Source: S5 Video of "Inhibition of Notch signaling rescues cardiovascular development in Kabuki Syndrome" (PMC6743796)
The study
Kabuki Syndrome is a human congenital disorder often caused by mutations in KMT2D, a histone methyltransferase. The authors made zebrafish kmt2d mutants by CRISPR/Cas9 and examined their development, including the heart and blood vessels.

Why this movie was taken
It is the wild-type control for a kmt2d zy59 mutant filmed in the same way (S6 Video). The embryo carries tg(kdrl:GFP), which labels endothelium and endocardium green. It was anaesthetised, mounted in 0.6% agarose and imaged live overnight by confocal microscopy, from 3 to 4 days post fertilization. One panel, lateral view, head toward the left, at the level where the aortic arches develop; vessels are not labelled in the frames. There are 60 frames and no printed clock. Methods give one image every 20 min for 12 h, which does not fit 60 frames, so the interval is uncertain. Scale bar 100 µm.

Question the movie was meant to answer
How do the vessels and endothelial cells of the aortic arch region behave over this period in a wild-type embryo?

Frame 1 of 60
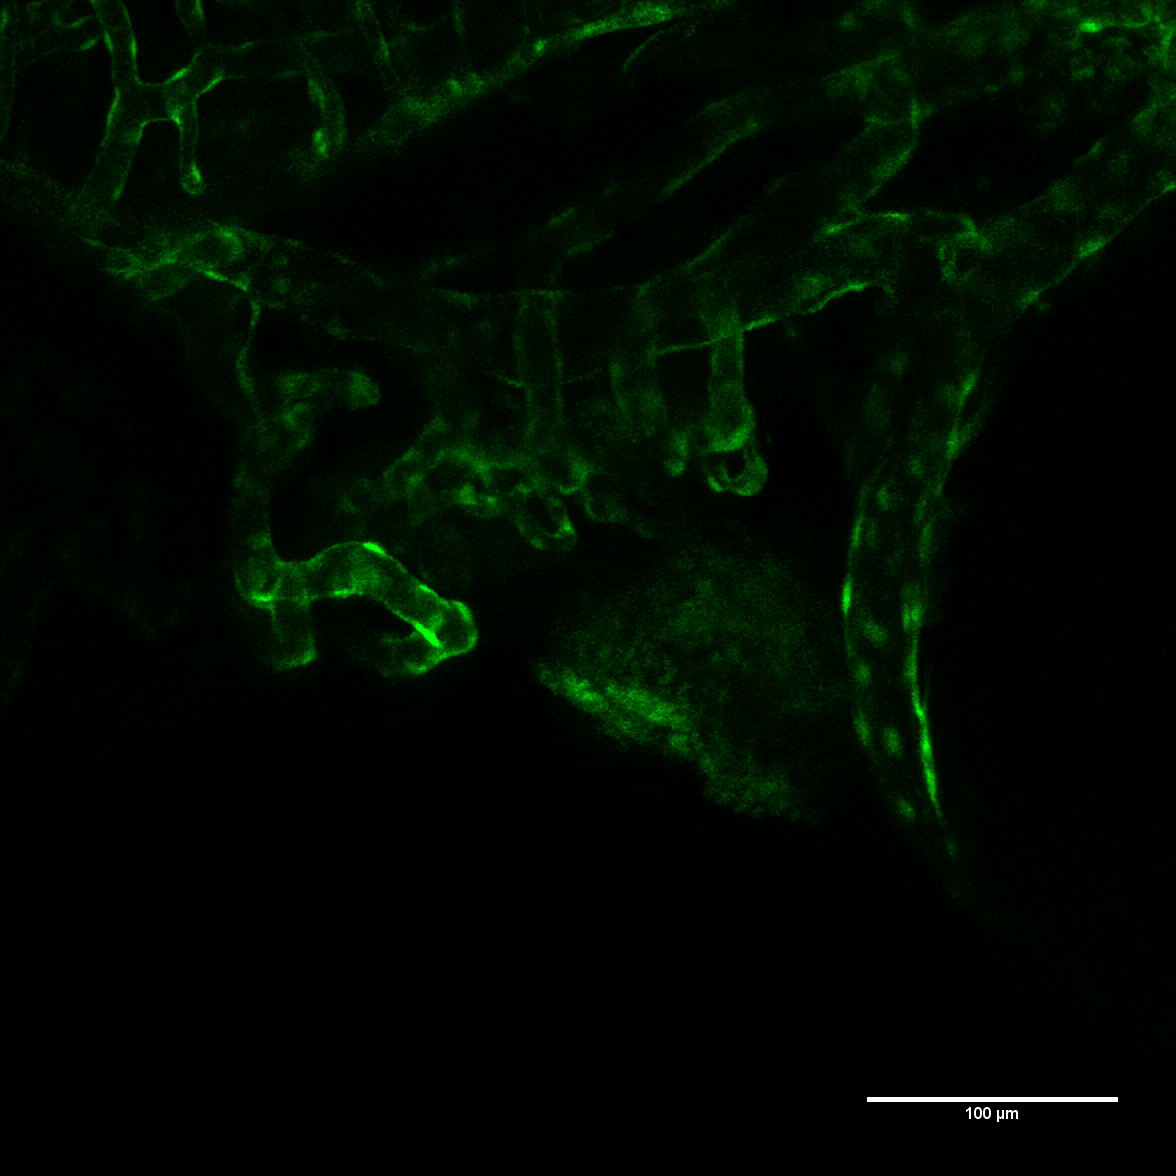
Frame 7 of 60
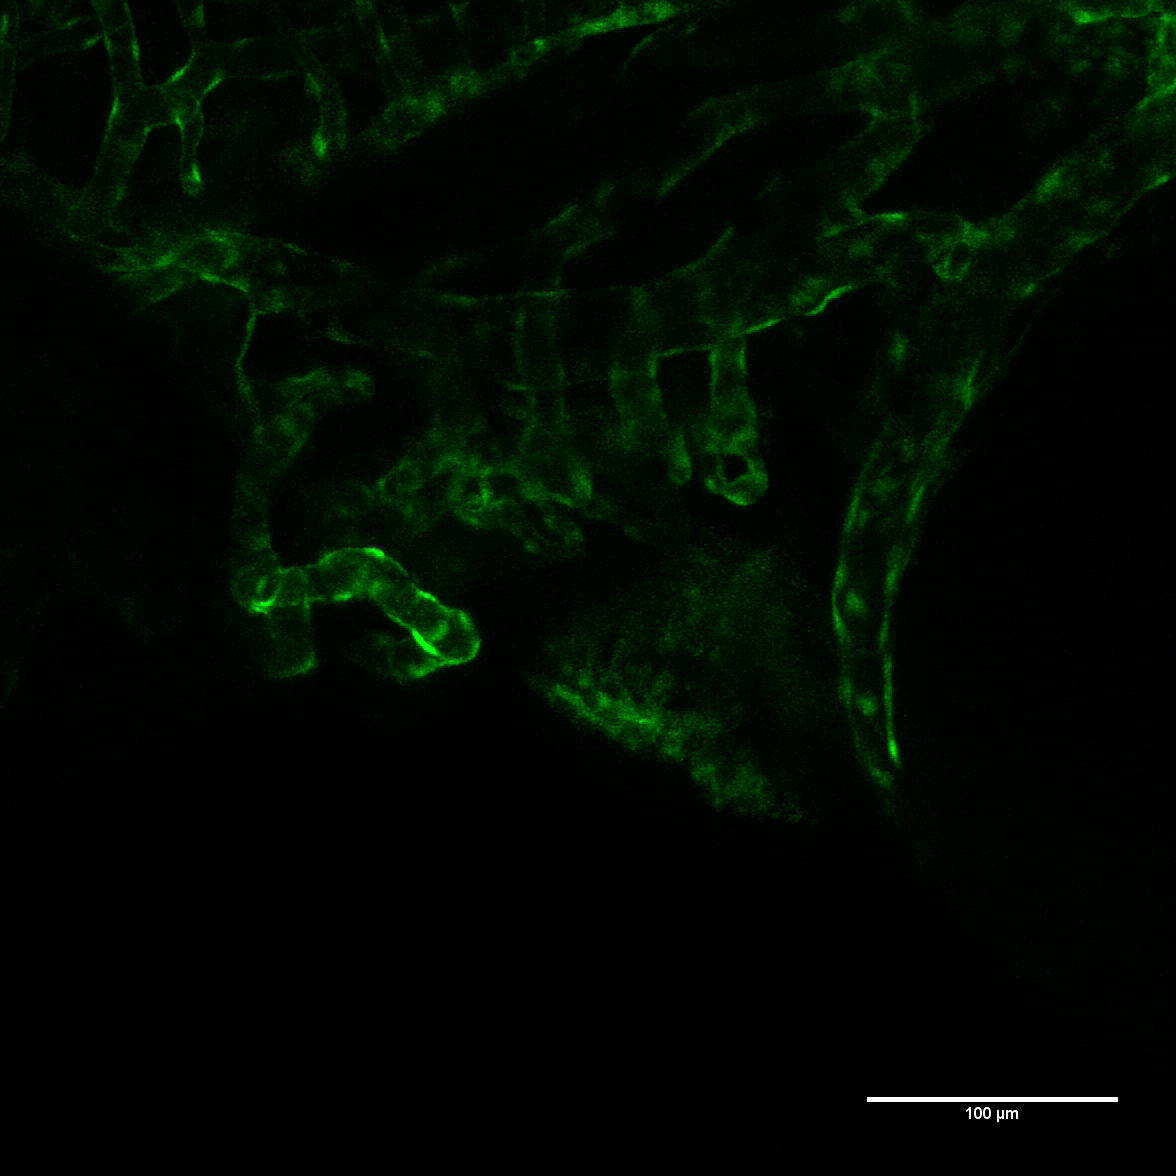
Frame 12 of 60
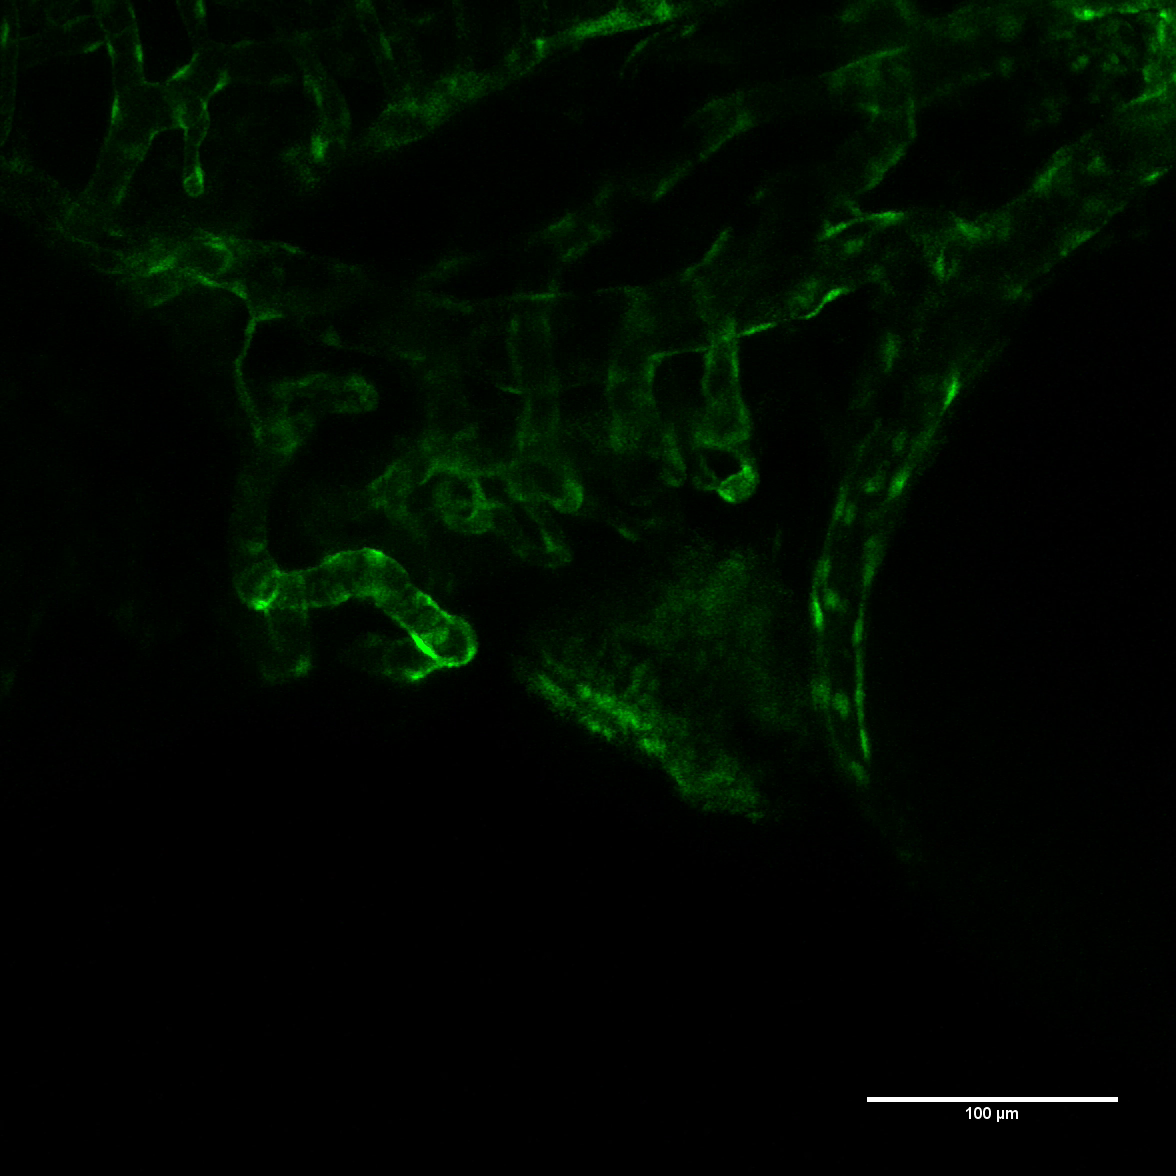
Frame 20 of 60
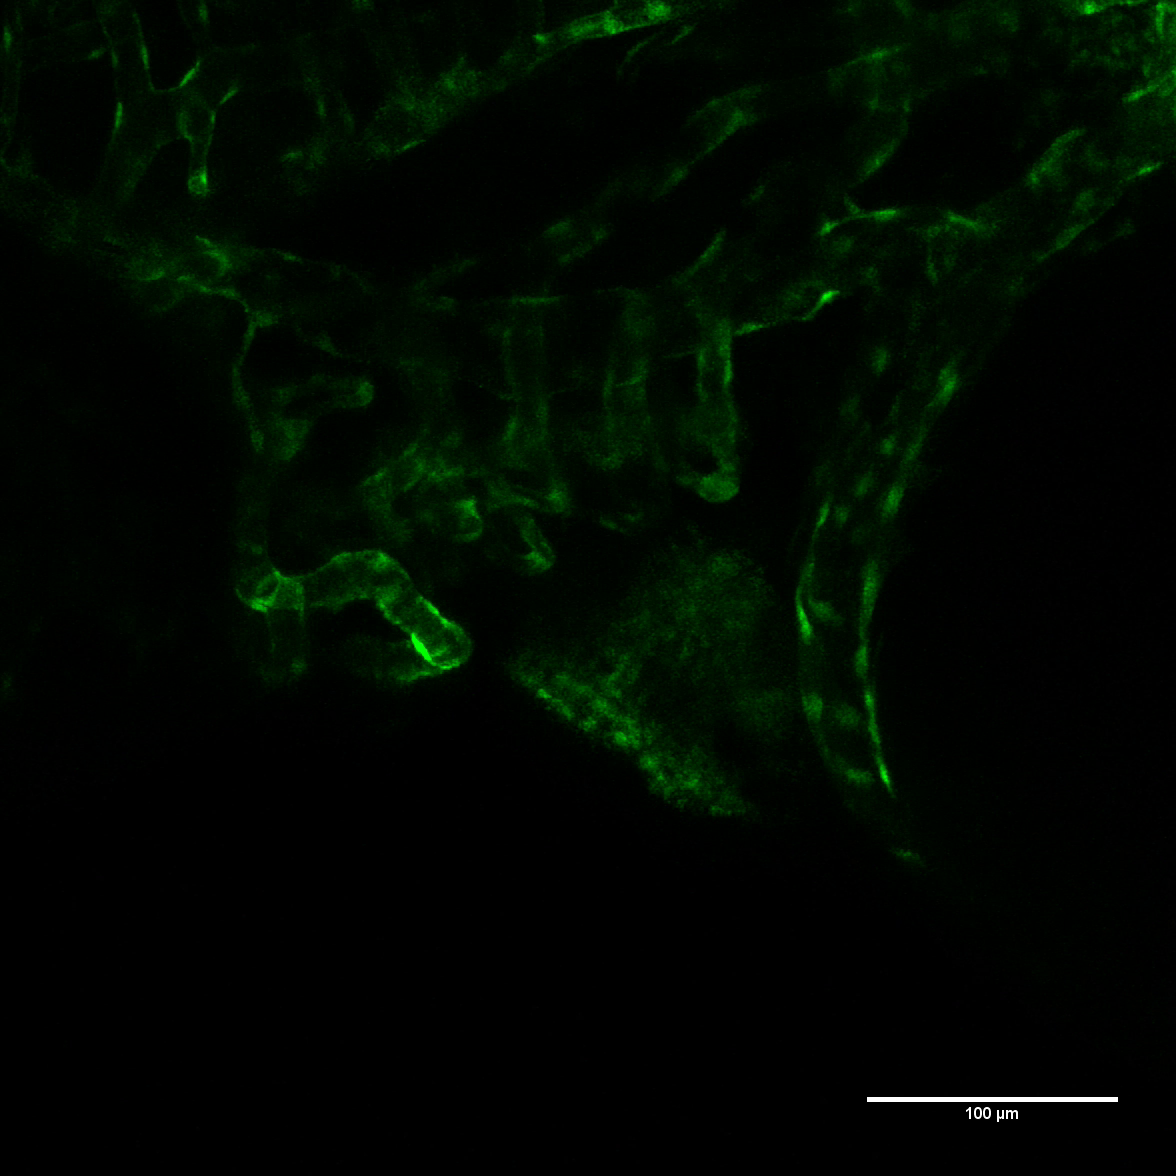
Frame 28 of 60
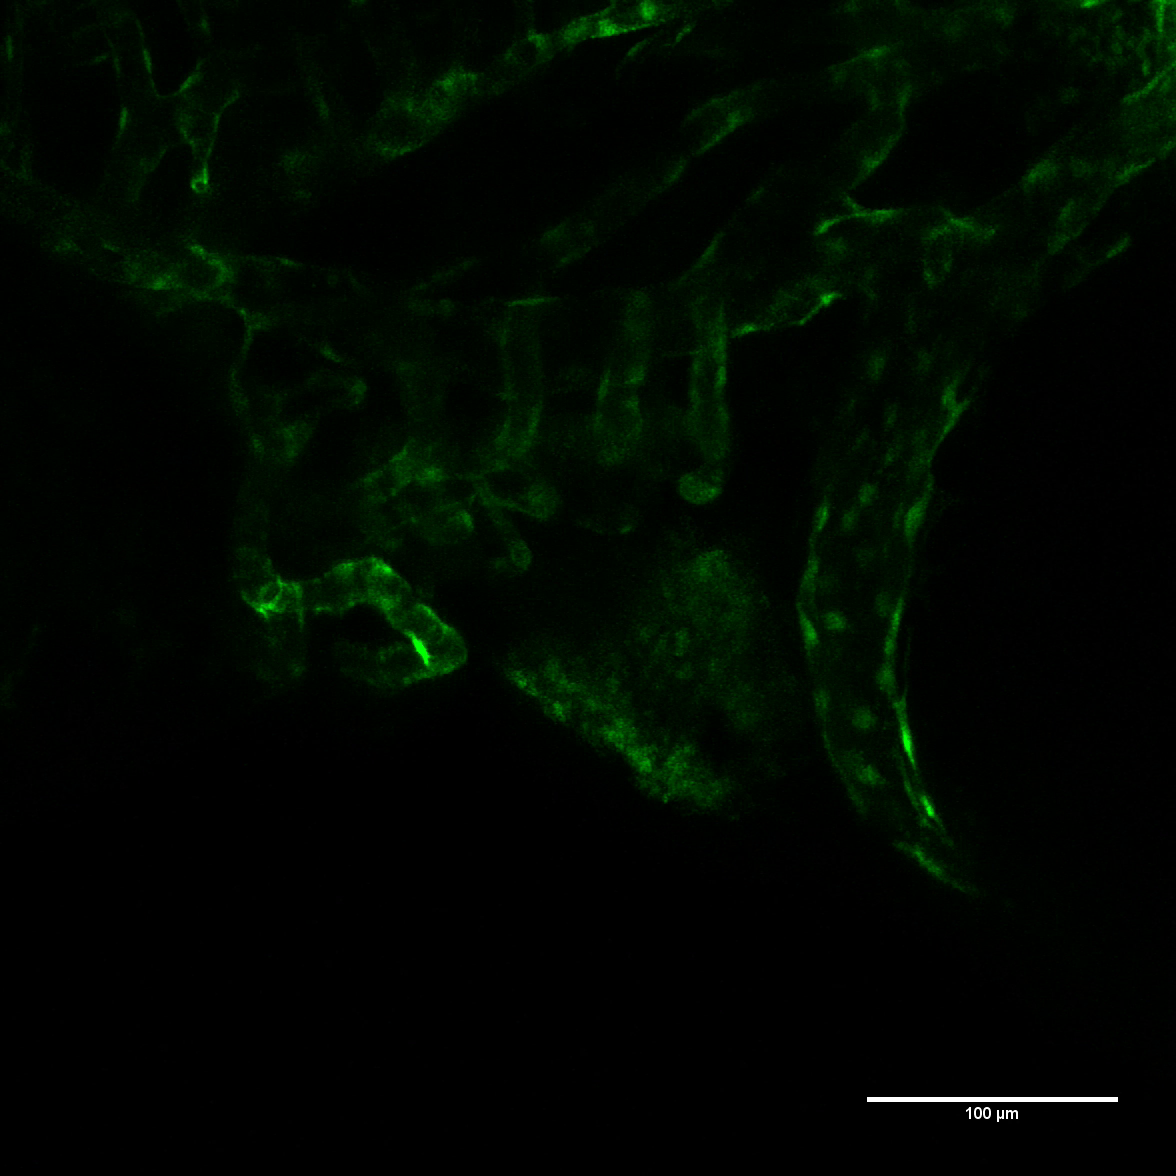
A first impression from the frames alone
The common cardinal vein narrows, reverses at about frame 14, and then roughly triples in apparent width. The vein's profile falls from roughly 27 to 17 µm by about frame 14, then broadens to roughly 36 µm by frame 28, 44 µm by frame 44 and just over 50 µm by frame 60. Most of the widening comes from the rear wall moving tailward. This vein is expected to shrink at this age as it retreats from the yolk, so the early part fits known development and the reversal does not. Inference: the vein may distend from venous congestion as the heart slows under long anaesthesia, or it may turn a broader face to the viewer. The control's baseline may therefore include a mounting or anaesthetic response, which matters when it is compared with the mutant.

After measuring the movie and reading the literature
A large vein narrows, then widens, while filmed
In one normal zebrafish embryo filmed overnight, the outline of the big vein behind the heart narrowed by about a third and then widened about 2.6-fold; of two other readable normal embryos of that age, one widened a little and one appeared to narrow, and a flat projection cannot show whether the vein truly dilated.

Nothing here tests the cause: vein cross-section, heart rate and blood flow cannot be measured from this projection. What follows separates what is seen from what is guessed.

The common cardinal vein carries blood down behind the heart and over the yolk. In this one wild-type embryo its outline narrows and then broadens, at 4 of 4 levels traced. The average is 31.6 µm at frame 1, 21.6 at frame 14, 39.9 at frame 28, 46.0 at frame 44 and 56.3 at frame 60. The walls are visible by eye, and kymographs show the reversal. The increase is 2.6-fold from the minimum, 1.8-fold from the start.

The first account needs one correction. After frame 14 the rear wall moves most, but over the whole film the front wall, moving headward about 20 µm, contributes more at all 4 levels.

From frame 14, 3 of 4 pairs of nuclei spread apart across the vein 2.3- to 2.5-fold, the fourth 1.6-fold. Four of five nuclei end at nearly the same fractional place between the walls, one after wandering; the fifth moves inward from the rear edge. Along the vein, spacing shortens in 4 of 5 pairs. This argues against a round tube rolling over. It does not exclude a flattened vein turning its broad face to the viewer, and uneven fading suggests some tilt or focus change. The narrowing phase could not be tested this way.

It is not general. Of three readable wild types aged 3-4 dpf, two widen (this one, and S11 by 26-38%) and one appears to narrow (Fig 5G, by eye). S3, a day younger, narrows. The full sequence appears in none of the five movies opened.

Congestion as the heart slows remains possible. The heart texture gives no sign of arrest, but bleaching weakens that test and mere slowing is not excluded. In the nearest paper opened, PMC11632009, tricaine-reduced flow affected trunk veins less than arteries. My preferred, untested reading is passive reshaping by neighbouring tissue, about 40%; against it, the rear wall ends beyond its starting place at 3 of 4 levels. Orientation gets 30% and congestion 20%.

The text passages and Figs 5 and 9 do not measure this vein. The supplementary figures were not opened. Searches found no report. The lesson is small: a single mounted control is a poor baseline for this vein's calibre.

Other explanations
1. Orientation: an already flat vein turns its broad face to the viewer (about 30%). For: uneven fading (dorsal 0.42, arches 0.44, opercular artery 0.73 of starting signal) suggests tilt or focus change; a thin ribbon turning also keeps fractional nuclear positions; the shortened spacing along the vein in 4 of 5 pairs could be foreshortening. Against: a round tube rolling should sweep nuclei one way, and 4 of 5 keep their place (the fifth moves inward by 0.10). 
2. Venous congestion under anaesthesia (about 20%, may coexist). For: MS-222 throughout; S11 also widens; heart texture changes late. Against: Fig 5G narrows; no arrest evident, since frame-to-frame heart similarity falls 0.64 -> 0.30 while the opercular artery stays 0.88-0.94, but bleaching and slow sampling make this weak, and slowing without arrest is not excluded. In PMC11632009 tricaine-reduced flow affected trunk veins less than arteries, in another vein and at a higher dose. 
3. Developmental growth/remodelling (about 8%). For: steady widening in frames 28-60. Against: existing nuclei are spread apart; direction differs between wild types. 
4. Artefact of bleaching or edge detection: under 2%.

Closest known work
Nearest paper opened: PMC11632009: 2 h of high tricaine at 48 hpf shrinks zebrafish trunk arteries and affects trunk vein diameter less. Same: vein calibre, kdrl reporter, tricaine. Differs: posterior cardinal and tail veins, younger age, fixed time points for the drug, no reversal. Not opened: PMC10798624 (lumen size in mutants), PMC8318303 (caudal vein pruning). Seven searches on vein remodelling, calibre, duct of Cuvier and congestion and one on anaesthesia gave no title or opening describing this. Left as new: only an uncaused, single-embryo reversal in projected width of the common cardinal vein. The expected shrinkage of this vein is recalled knowledge; S3 is consistent with it.

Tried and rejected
Threshold wall finding gave erratic widths because gaps and the heart broke the outline; replaced by gradient-ridge tracking with end points set by eye, whose rear trace at y=600-620 runs straight across frames 1-12, slightly outside the bright ridge. Heart-texture correlation: weak, because of bleaching. Heart area by threshold: noisy, not used. Registration of the upper-left region gave shifts of at most 11 px, too small to cause the width change. The horizontal vessel above the arches appears to be the lateral dorsal aorta, so its lack of obvious widening is no test of venous congestion. S11 at y=440 broke up and was dropped; its rear wall lies close to the frame edge at y=480.

